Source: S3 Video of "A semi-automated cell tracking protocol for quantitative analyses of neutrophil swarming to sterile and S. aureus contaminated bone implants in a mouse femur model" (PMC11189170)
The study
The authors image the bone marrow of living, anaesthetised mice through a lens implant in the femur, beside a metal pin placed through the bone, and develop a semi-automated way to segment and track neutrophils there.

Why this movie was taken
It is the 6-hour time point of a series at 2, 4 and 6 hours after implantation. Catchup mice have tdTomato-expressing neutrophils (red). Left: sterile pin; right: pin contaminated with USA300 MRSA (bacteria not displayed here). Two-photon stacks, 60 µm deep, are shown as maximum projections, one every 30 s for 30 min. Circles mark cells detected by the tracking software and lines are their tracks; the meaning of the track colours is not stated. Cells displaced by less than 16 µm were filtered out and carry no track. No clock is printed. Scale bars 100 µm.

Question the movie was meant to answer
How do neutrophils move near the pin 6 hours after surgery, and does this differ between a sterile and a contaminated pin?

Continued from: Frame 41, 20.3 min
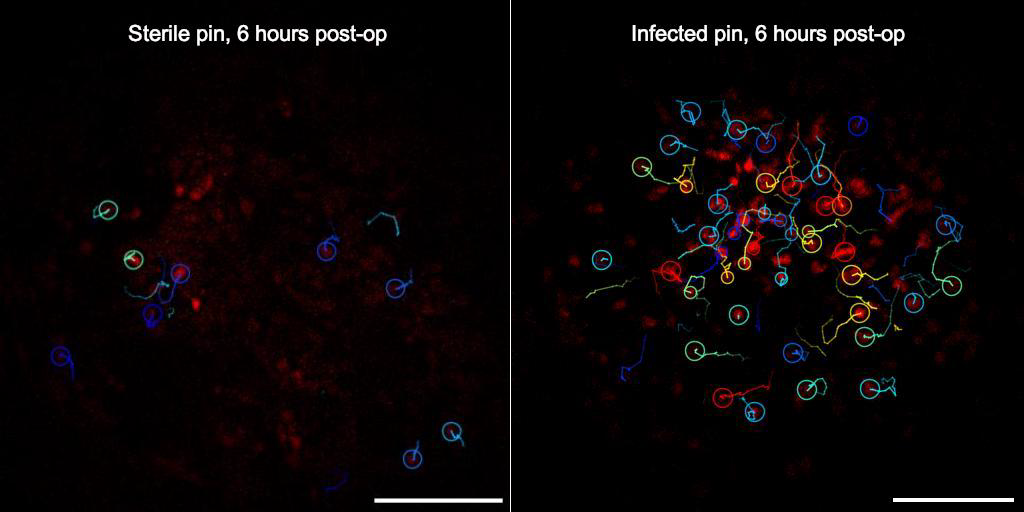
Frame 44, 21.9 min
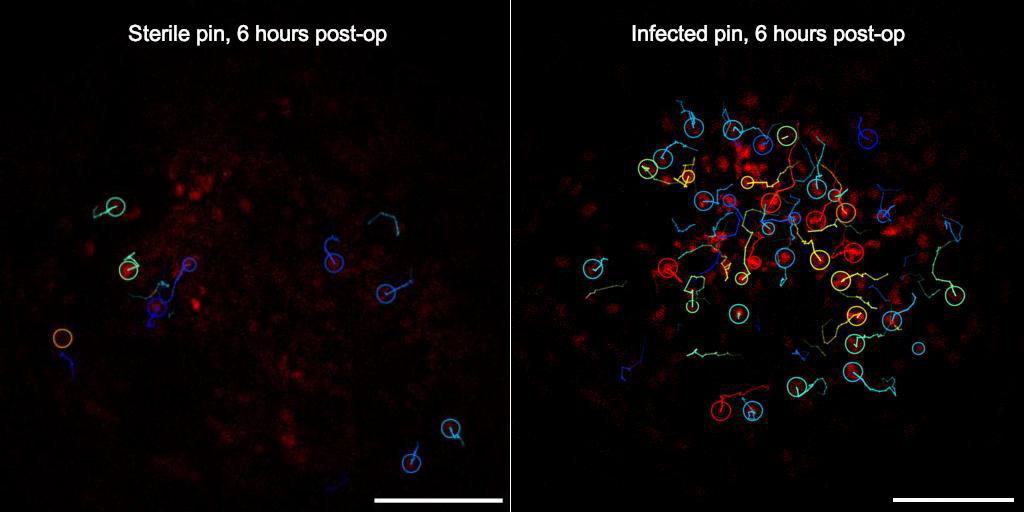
Beside the contaminated pin, neutrophils again make local approaches without a field-wide swarm. The bright cell below the upper mass elongates and shifts about 13 µm the same way as the cell that passed it, far more than the few micrometres of shift shared by the field. The two stay roughly 16 µm apart. A trail cue could link them, but one distant attractant acting on both would look the same.

Lower down, two neutrophils crawl about 20 and 23 µm toward a slow-moving pair, closing gaps from about 43 to 23 and 46 to 29 µm. The pair itself does not tighten, so this is an approach, not yet a cluster. In the upper crowd, separate bodies join into a branching shape and then an irregular mass, repeating the earlier coming and going, although depth changes could contribute. Another neutrophil crawls about 16 µm outward.

Beside the sterile pin, reliably tracked cells move about 11 µm or less, without gathering; the remaining cell of the earlier pair goes another 10 µm toward the row.

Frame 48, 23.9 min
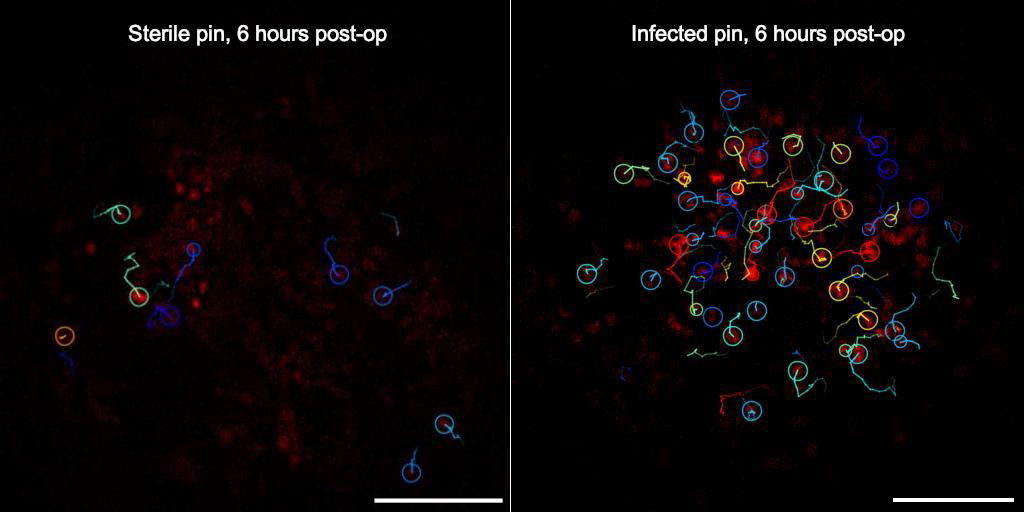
Neutrophils beside the contaminated pin are exchanging partners. One of the two approaching cells noted at 21.9 minutes keeps crawling and closes on the lower member of the slow pair, from about 24 to 10 µm, mostly within the first minute. The pair itself opens from about 22 to 32 µm. The second approacher stops gaining on the pair, but another cell comes within 10 µm of it from about 32 µm away. Short-range signals from each cell could produce this, as could chance encounters among cells with similar headings.

The bright cell below the upper crowd moves another 10 µm in the direction of the cell ahead. That is also the direction of most tracked cells, so it need not be following a trail, and the leader's track ends. The upper mass loosens again, while two other neutrophils crawl 19-20 µm outward. More cells are circled (about 44, from 37), through arrival or better detection.

Beside the sterile pin, one neutrophil crawls about 23 µm in two minutes, so rapid crawling still does not require bacteria.

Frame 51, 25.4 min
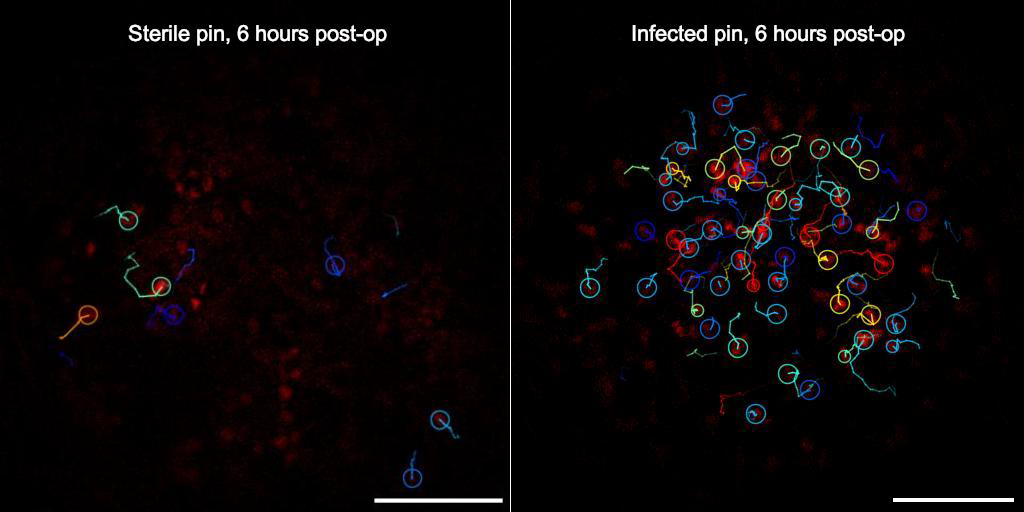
Neutrophils beside the contaminated pin again part from the partners they had just approached, so those meetings were encounters, not cluster seeds. Both close pairs noted at 23.9 minutes open, one gradually from about 10 to 21 µm and the other mostly within 30 seconds from about 10 to 19 µm. Meanwhile, two bright bodies in the upper crowd draw together from about 36 to 23 µm, beside several tracked cells. A weak, short-lived cue could gather them, although one neighbour's apparent 25 µm approach may include a track jumping onto a bright cell. Another neutrophil crawls steadily about 27 µm along the crowd's outer edge without joining.

The bright cell below the crowd moves about 10 µm, and most moving cells go the same way, five for every one against. Cells at the far, lower flank of the field hardly shift, so rigid tissue drift does not explain this; a common attractant or a local creep of the marrow could.

Beside the sterile pin, one neutrophil moves about 25 µm, over half of it in the first 30 seconds, and another crawls about 19 µm toward the row. Fast, intermittent crawling remains common to both pins.

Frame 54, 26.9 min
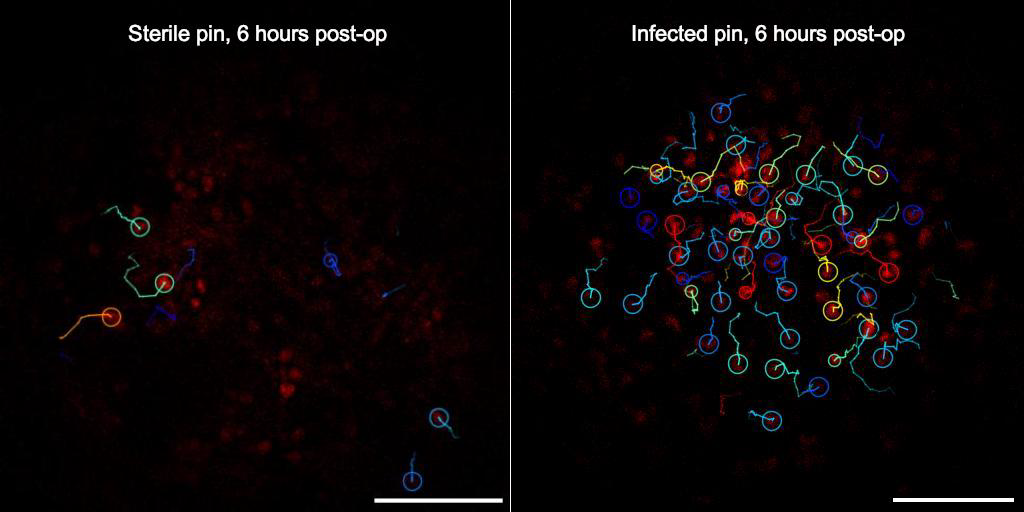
Neutrophils beside the contaminated pin again meet in pairs. On the side of the crowd away from the upper mass, two tracked cells crawl steadily toward each other, closing from about 26 to 9 µm, and a third moves about 15 µm their way from above. Farther down, another pair closes until one track ends, so contact there is unproven. In the upper crowd, the two bodies noted at 25.4 minutes merge into a compact bright mass within 30 seconds, then loosen into a dimmer column by 26.9, as earlier groupings did.

The shared movement is now at its strongest: about 30 tracked cells shift the same way, many by 8-13 µm, and only six or seven oppose them. Because the lower flank of the field does not shift with them, this is not whole-field drift; it is either many cells answering one cue or the marrow creeping locally. Runs of about 23-24 µm and one cell moving 12 µm against the shift show active crawling on top of it.

Beside the sterile pin, the fast neutrophil continues about 18 µm toward the row, mostly in the first 30 seconds, then slows. It may be responding to damage signals there, but no cells gather around it.

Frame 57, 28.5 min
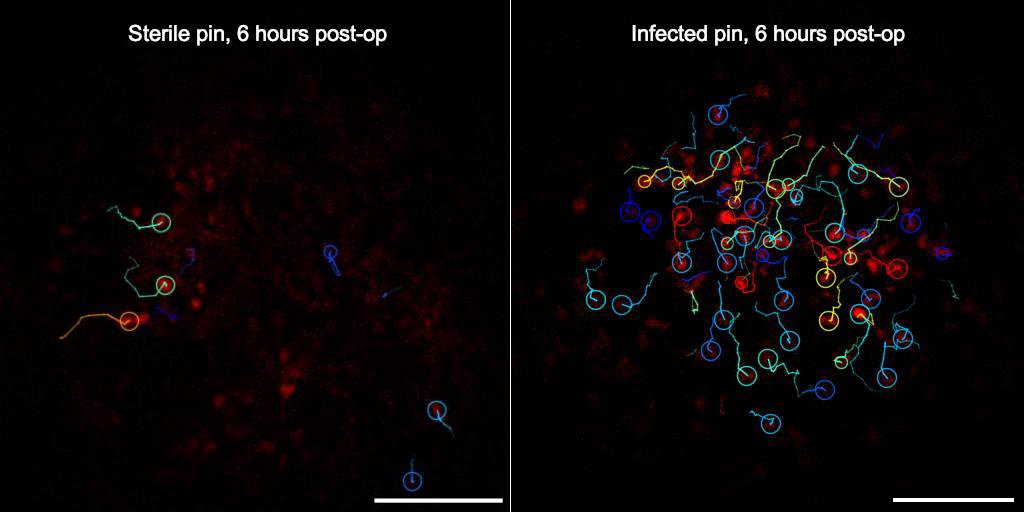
Neutrophils beside the contaminated pin again swap partners, and three of them now crawl in file along what is probably a shared route. On the crowd's outer side, these cells move 13-19 µm the same way, the second-to-last nearly retracing the path of the cell ahead; a tissue track or a trail cue could guide them. Their outward course crosses the common shift of the other cells, so that shift alone cannot explain it.

The converging pair noted at 26.9 minutes passes and parts gradually, from about 9 to 21 µm, so that meeting seeds no cluster. Nearer the upper crowd, another pair closes from about 30 to 10 µm, mostly in the last 30 seconds. The upper column thins. Just below it, a tracked neutrophil crawls up to other bright bodies and within a minute one compact, bright body about 13 µm wide remains, little more than one cell; overlap or a depth change could explain it, and its circle and trail add to its apparent size.

Beside the sterile pin, two neutrophils crawl about 14-16 µm toward the row, slowing as they near it. One approaches a bright neighbour, but no larger gathering forms.

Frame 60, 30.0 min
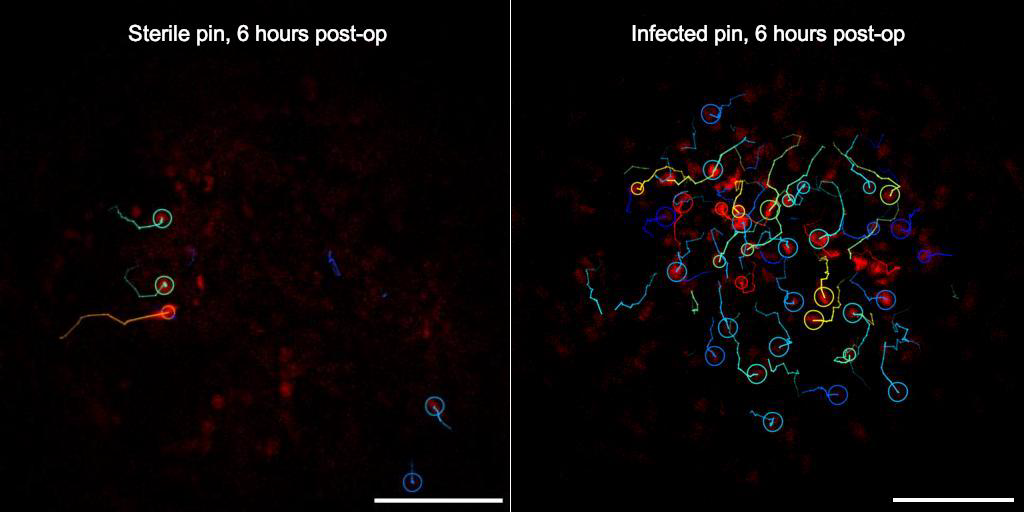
Neutrophils end the movie still crawling and regrouping beside both pins, without a stable, field-wide swarm. Beside the sterile pin, the fast neutrophil's track advances about 31 µm in 90 seconds, slowing from about 13 to 7 µm per 30 seconds, although its first step may jump onto the bright neighbour. A bright cell then overlaps a slow one beside the row; it may be arriving at a local damage cue, but projection cannot prove contact.

Beside the contaminated pin, the compact bright body noted at 28.5 minutes stays a single tracked cell and crawls about 9 µm. A neighbour from below moves up and brightens, ending about 20 µm from it, so two cells gather without fusing into a mass. The outward file slows to roughly 8-11 µm and one of its tracks ends. Elsewhere, two neutrophils close from about 35 to 21 µm, while bright cells on the crowd's flank form an irregular chain some 40 µm long whose tracks are lost, the largest grouping of these last minutes.

In these single fields, contamination goes with more neutrophils, more frequent brief groupings and faster typical movement, about 6 against 3 µm/min over 90 seconds, while the fastest cells are alike. Excluding short-displacement cells limits any comparison of arrest.

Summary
Neutrophils are drawn to damaged marrow by tissue signals and, when contamination is present, bacterial products; in other tissues they can also recruit one another through LTB4. Six hours after surgery, neutrophils crawl beside both pins in a stop-and-go manner. Fast cells cover about 10-16 µm/min, with brief faster bursts.

Beside the sterile pin, neutrophils are sparse. Throughout the movie, those on one flank of a nearly stationary row tend to move toward it: 12 of 13 tracks end nearer the row. Two meet at 14.7 min without drawing in others, and the clearest approaches come late (25.4-30.0 min).

Beside the contaminated pin, more neutrophils form a loose crowd, and most move with a shared bias: about 97 of 132 longer tracks end displaced from the crowd toward the field's lower side and 18 the opposite way, by about 22 µm on average. Within this stream, pairs meet and part, and brief multi-cell groupings form and dissolve (12.2, 18.3 and 25.9 min). A chain is still present at the end. The compact "mass" at 7.1-10.2 min is a single bright, circled neutrophil. No stable, field-wide swarm develops.

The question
The movie answers this partly. Neutrophils crawl intermittently near both pins, and the fastest cells look alike (about 12 µm/min over 90 seconds for the top twentieth on each side), so fast crawling does not require contamination. The typical tracked cell, however, moves faster beside the contaminated pin, about 6 against 3 µm/min; subtracting the shared shift leaves about 5.6 against 3.5. Number and grouping also differ: about 30 circled cells against 10 at the start and roughly 35 against 5 at the end, with brief clusters of several cells seen only on the contaminated side, where crowding alone makes them more likely.

With one field per condition, differences in depth, display or marrow clarity could contribute. Circles mark only cells displaced by at least 16 µm, so they overstate the difference in cell number and hide arrest, and lost tracks blur identities. The pin surface and bacteria are not shown, so movement toward them cannot be judged.

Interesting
1. Most neutrophils beside the contaminated pin shift the same way for 30 minutes. The upper crowd shifts most and the lower flank of the field hardly at all, so rigid drift is excluded. One distant attractant could bias them, or the marrow could be creeping locally; the contaminated fields at 2 and 4 hours show a similar uneven shift, while the sterile ones do not. I am confident of the bias, not of its cause. A static label for vessels or collagen, with the pin and bacteria shown, would decide.

2. Neutrophil groupings beside the contaminated pin form and dissolve within minutes. Cells leaving clusters and joining others is known from transient swarms in infected mouse tissue, and GRK2 desensitises the receptors for the swarm attractants (PMC9038224). Relay signals may therefore be weak or shut off quickly here. I am moderately sure of the grouping, less of real contact. Single-plane 3D analysis, LTB4-receptor blockade and neutrophil GRK2 loss would test this.

3. Sterile-side neutrophils approach the row from one flank, and some slow nearby (2.0 and 25.4-30.0 min), while the tissue there shifts by only a few micrometres. The row may mark a vessel or damaged edge. My confidence is moderate for the direction, low for the cause. Vessel and dead-cell dyes, with directional analysis in more mice, could test it.

4. Contaminated-side neutrophils sometimes crawl in file or retrace a neighbour's path (4.1, 11.7-13.2 and 28.5 min). A trail or tissue route is possible, but neutrophils elsewhere do not follow predetermined tissue paths (PMC9038224) and the shared heading would also line cells up, so my confidence is low. Comparing path overlap with randomised tracks would help.

